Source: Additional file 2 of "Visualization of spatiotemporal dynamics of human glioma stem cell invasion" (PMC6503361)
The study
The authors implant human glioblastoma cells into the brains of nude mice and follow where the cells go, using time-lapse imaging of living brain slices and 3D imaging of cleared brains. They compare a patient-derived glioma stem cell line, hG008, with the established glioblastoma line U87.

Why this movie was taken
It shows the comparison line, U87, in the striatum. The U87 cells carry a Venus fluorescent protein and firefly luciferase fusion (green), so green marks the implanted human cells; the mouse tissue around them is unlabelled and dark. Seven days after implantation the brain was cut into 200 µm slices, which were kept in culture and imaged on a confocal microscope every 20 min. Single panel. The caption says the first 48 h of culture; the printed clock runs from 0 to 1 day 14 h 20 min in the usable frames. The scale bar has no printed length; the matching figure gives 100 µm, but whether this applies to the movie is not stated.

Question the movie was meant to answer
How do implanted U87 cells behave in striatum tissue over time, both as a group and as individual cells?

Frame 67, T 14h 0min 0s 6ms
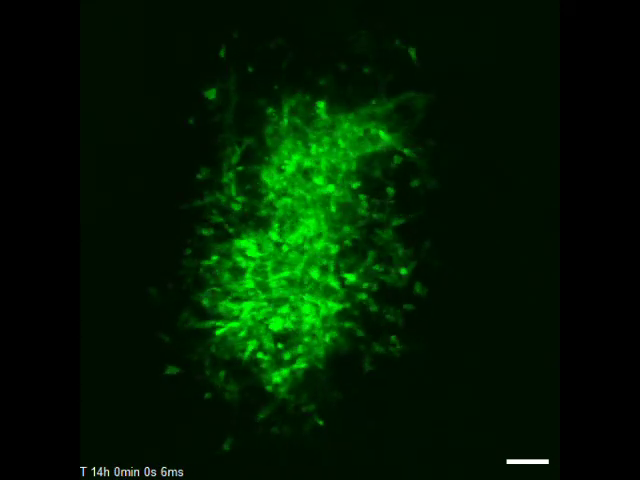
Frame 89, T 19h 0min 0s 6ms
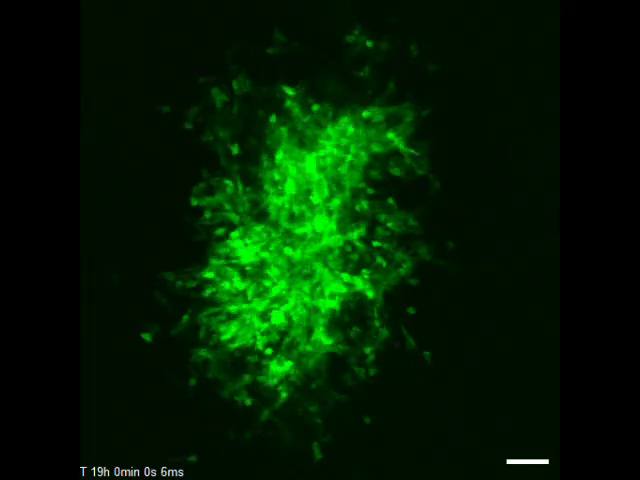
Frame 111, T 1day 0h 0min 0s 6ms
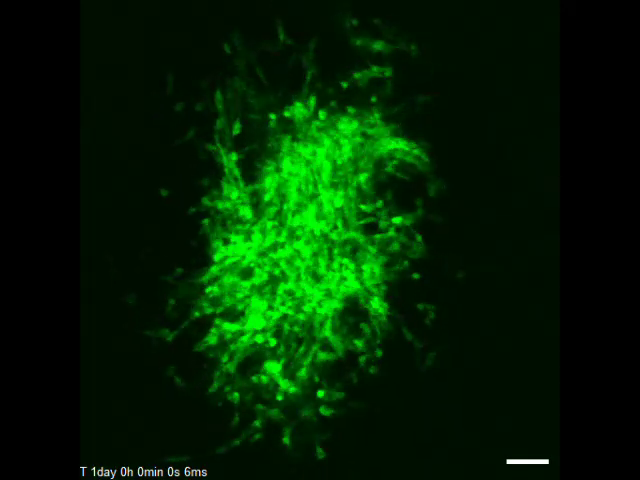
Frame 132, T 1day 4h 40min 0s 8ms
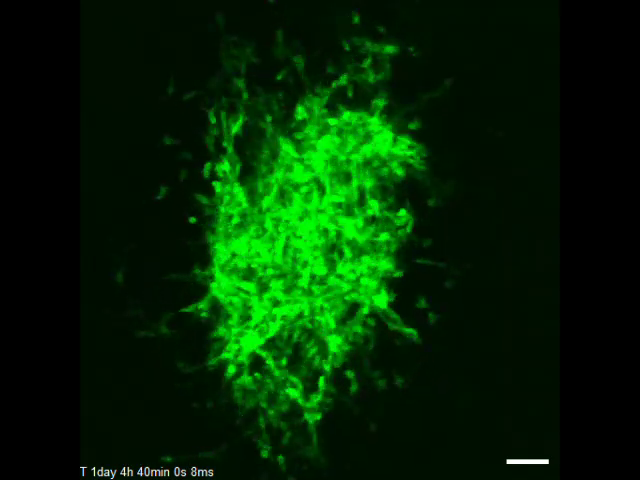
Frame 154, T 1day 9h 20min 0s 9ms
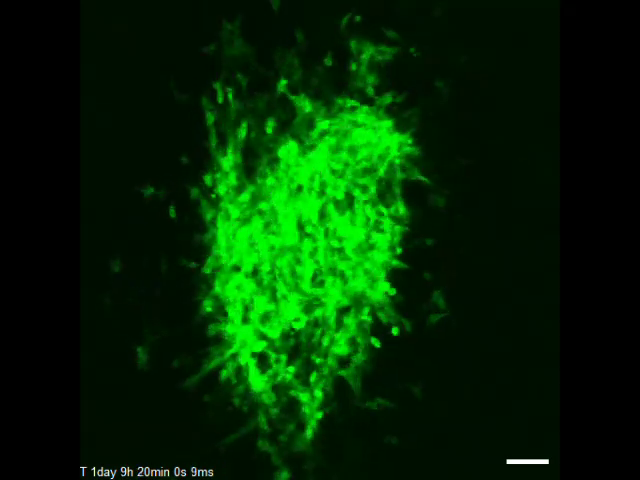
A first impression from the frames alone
The core broadens by filling territory its fringe had already scouted, then re-forms a sharp border there. Seen: scattered U87 cells occupy the right flank by about 12-16 h and the upper left flank by about 14-24 h, while the solid core is narrow. From about 24-29 h these zones fill, and the dense mass ends in a fairly abrupt border close to where the separate cells had been; on the upper left the new border runs along the earlier file. Meanwhile the outermost cells on the right gain little further distance after about 19 h, and those on the left little after about 27 h. Inference: invasion may work in two steps, sparse pioneers that stall and a following mass that packs in behind them, rather than continuous dispersal. The notes record thinning and refilling but do not link the new core edge to the earlier fringe. Focus drift, or a wider part of the graft entering the plane, could give the same pattern.

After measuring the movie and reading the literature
Tumour edge thickens where scattered cells settled earlier
In one cultured brain slice, single tumour cells spread a short way out on both sides of a graft and much of that strip later became solid tumour, but ordinary spreading and growth would look the same.

What could not be tested comes first. The movie has no depth data, no nuclear label and no countable divisions, so where the filling cells come from is unknown. The test that could be run went against the proposed rule: knowing where the fringe was adds almost nothing to predicting where the core will be.

The sequence itself is there on the flanks of this one graft. Single cells loosen from a compact mass while the core does not widen on the right until after 19 h; overall core area then grows and levels off at about 33 h. In 12 of the 13 sectors where the core made a lasting advance, the fringe got there first. In 5 of 18 sectors the core made no such advance. A sharp lateral border re-forms by 29 h. The size of the gain depends on the threshold, 53% or 19%, but the order does not.

Near the core, ground that held early cells was more often filled than empty ground at the same distance, 81% against 46% at 14-20 px. Far out it was not filled, and at the upper pole a long fringe remains outside the core.

The claim that the outermost cells stall is not generally supported. It holds for the single outermost cell on each side, but the third outermost cell kept moving out, and the number of cells well beyond the core rose from 3 to 11 between 27 and 38 h. Dispersal continues.

Filling ran outward from the core in 8 of 10 row bands. In one band at the upper left, an outlying file became solid at about 21 h and the inner gap only at 27-30 h; a neighbouring band shows this weakly. Tracking shows no net outward stream at the core border, although the left fringe moves outward and the outer right core drifts outward for a time.

A front of dispersing and growing cells gives low density before high density without special pioneers, and is the best explanation, at about 0.6. Growth is inferred, not shown: total signal rises 2.9-fold, but tracked objects also brighten. A deeper part of the graft or a thinning slice remains possible.

The paper pictures the broadening in Fig. 2a without discussing it. U87 spheroids in gel already show fast early dispersal that slows, with the core doing the opposite. What is left is that pattern in brain tissue, in one slice.

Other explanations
1) Wider deep graft, slice thinning, or cells moving toward the imaged plane: about 0.25. For: no z-data; smooth oval final core; tracked objects brighten somewhat; 2 of 4 hG008 movies also gain signal over a similar period (files 3 and 6). Against: the other 2 of 4 (files 4 and 5) lose signal then, and the strong brightening of hG008 comes mostly later; fringe sharpness is steady at 0.13-0.15; many flank cells move in plane. Not excluded.
2) Stalled pioneers set the later core edge: about 0.1. For: 12 of 13 sector order, matched-distance conversion, mostly inside-out filling. Against: no predictive gain, variable delay, 5 of 18 sectors with no lasting core gain, fringe continuing outward.
3) Tissue boundary or axon bundles limit the core: about 0.05. For: both core edges plateau; cells skirt a dark round hole. Against: cells cross the limit; tissue is unlabelled.
4) Saturation or brightness alone: below 0.05. It inflates the gain (1.53 vs 1.19) but the order survives a rising threshold.

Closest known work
Nearest: PMC6212459 (Oraiopoulou 2018; opened as passages). Same: U87 disperses as single cells; the invasive radius expands fast in the first 24 h then slows, and the core radius does the opposite; modelled with proliferation, motility and adhesion. Different: spheroids in ECM-like gel, photographed daily in brightfield, averaged radii. What is left as new: the same order in brain tissue, resolved by sector in one slice, with a test that the core fills ground the fringe held.
PMC6375955 (Alieva 2019; opened as passages). Same: at glioma borders cells move outward, inward and along the border. Different: patient-derived cells in vivo; no core refilling in the passages read.
PMC3744529 ('go or grow'; abstract only), not opened. Iterative perivascular growth is a lead from memory; my searches did not return such a paper.

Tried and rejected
Raw sector correlation of fringe with core gain (rho 0.50-0.68) was dropped because both share the starting edge; the partial value is 0.28, 0.41 and 0.02 at 12, 16 and 19 h. A fixed delay was rejected. Overlap with the newly filled ground (fixed threshold): fringe map 0.52, 0.55, 0.48 from 12, 16, 19 h; blurred core shape alone does better, 0.61, 0.59, 0.55. My first draft accepted the stall claim from single outermost cells and treated local thickening as general; rechecking checks went against both. Constant peak brightness of detached objects is weak evidence, since a threshold selects them. Optical flow recovered a known 2 px shift.

